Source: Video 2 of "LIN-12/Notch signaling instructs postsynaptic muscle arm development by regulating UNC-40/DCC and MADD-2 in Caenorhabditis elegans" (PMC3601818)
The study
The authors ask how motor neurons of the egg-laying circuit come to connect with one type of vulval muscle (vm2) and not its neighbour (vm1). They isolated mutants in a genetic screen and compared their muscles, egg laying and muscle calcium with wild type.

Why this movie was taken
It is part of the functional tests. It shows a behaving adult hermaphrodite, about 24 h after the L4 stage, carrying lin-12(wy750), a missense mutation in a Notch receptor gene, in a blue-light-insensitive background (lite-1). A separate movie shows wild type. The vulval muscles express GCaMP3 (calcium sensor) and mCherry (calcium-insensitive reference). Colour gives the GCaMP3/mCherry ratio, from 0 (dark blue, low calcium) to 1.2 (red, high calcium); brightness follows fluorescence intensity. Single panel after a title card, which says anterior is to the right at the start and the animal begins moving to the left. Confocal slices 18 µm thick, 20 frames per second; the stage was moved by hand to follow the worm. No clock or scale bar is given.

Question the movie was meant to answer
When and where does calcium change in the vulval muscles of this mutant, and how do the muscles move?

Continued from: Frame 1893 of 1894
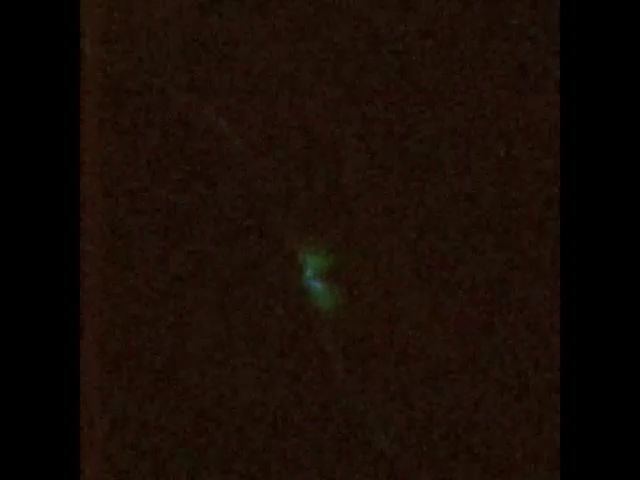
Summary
Vulval muscles in anterior and posterior groups pull the vulva open when calcium enters them. In wild type, HSN and VC neurons excite mainly vm2, and joint contraction should open the vulva best. In this lin-12 mutant, each group still generates strong calcium transients, but they occur alone or seconds apart. Counting video time at 20 frames per second, the muscles appear at about 5 s near rest. The anterior group fires alone at about 12 s, the posterior at about 15 s and the anterior weakly at about 20 s. Both stay quiet until about 41 s while the worm makes a deep ventral turn that reverses its heading. The groups then alternate: anterior (about 41 s), posterior (45 s), anterior (50 s). The strongest pair follows, posterior from about 52 s and anterior from about 56 to 62 s. A lone posterior transient comes at about 71 s. The anterior group fires at about 84 s and 86 s, before a final posterior transient at about 90 s. By about 95 s both groups are near rest. No egg emerges.

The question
The movie answers this largely, by group: posterior (frame 317), the tail of the following anterior event (437), anterior after posterior (1221), posterior alone (1441), anterior alone (1681) and rest (1893). Onsets within a double lie about 2–4.5 s apart. Both groups are well raised together for about 1.6 s near 57 s, but their peaks stay apart. Movement is less certain: the anterior half forms a compact wedge at high calcium (1221, 1681), but bending also folds resting muscles (677). The midline cleft is deepest during the 57 s overlap, so the vulva may part slightly. In the companion wild-type movie the two groups rise nearly together in the strong transients, and eggs are laid, although a lone posterior transient occurs there too. One-sided twitches are therefore not unique to the mutant; the lack of joint strong transients is the difference. One animal of each genotype is seen, and vm1 and vm2 are unresolved.

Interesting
First, either group can lead, with delays of seconds. This suggests separate or uneven excitation with weak coupling, rather than one group driving the other. Later work describes the same asynchrony in animals lacking vm2 arms (PMC5142809), but the arms are not visible here. I am confident of the order changes, less so of the cause. Activating one group optogenetically while imaging the other, in wild type, mutant and gap-junction mutants, would test coupling.

Second, calcium is often highest at the midline ends of the firing muscles. In other work twitch calcium is greatest at the ventral tips of vm1, which VA7 and VB6 innervate (PMC5142809), so these may be vm1 twitches that need no vm2 arms; converging fibres could look the same. Confidence is low; separate vm1 and vm2 labels could decide.

Third, six of seven anterior transients begin while the cluster holds its length or lengthens, and four of five posterior ones while it shortens, so body bends may time the two groups differently. The deep turn passed with no transient, so bending alone is not sufficient. Confidence is low, with few events and length an indirect measure of posture; tracking the whole body during many transients would test it.

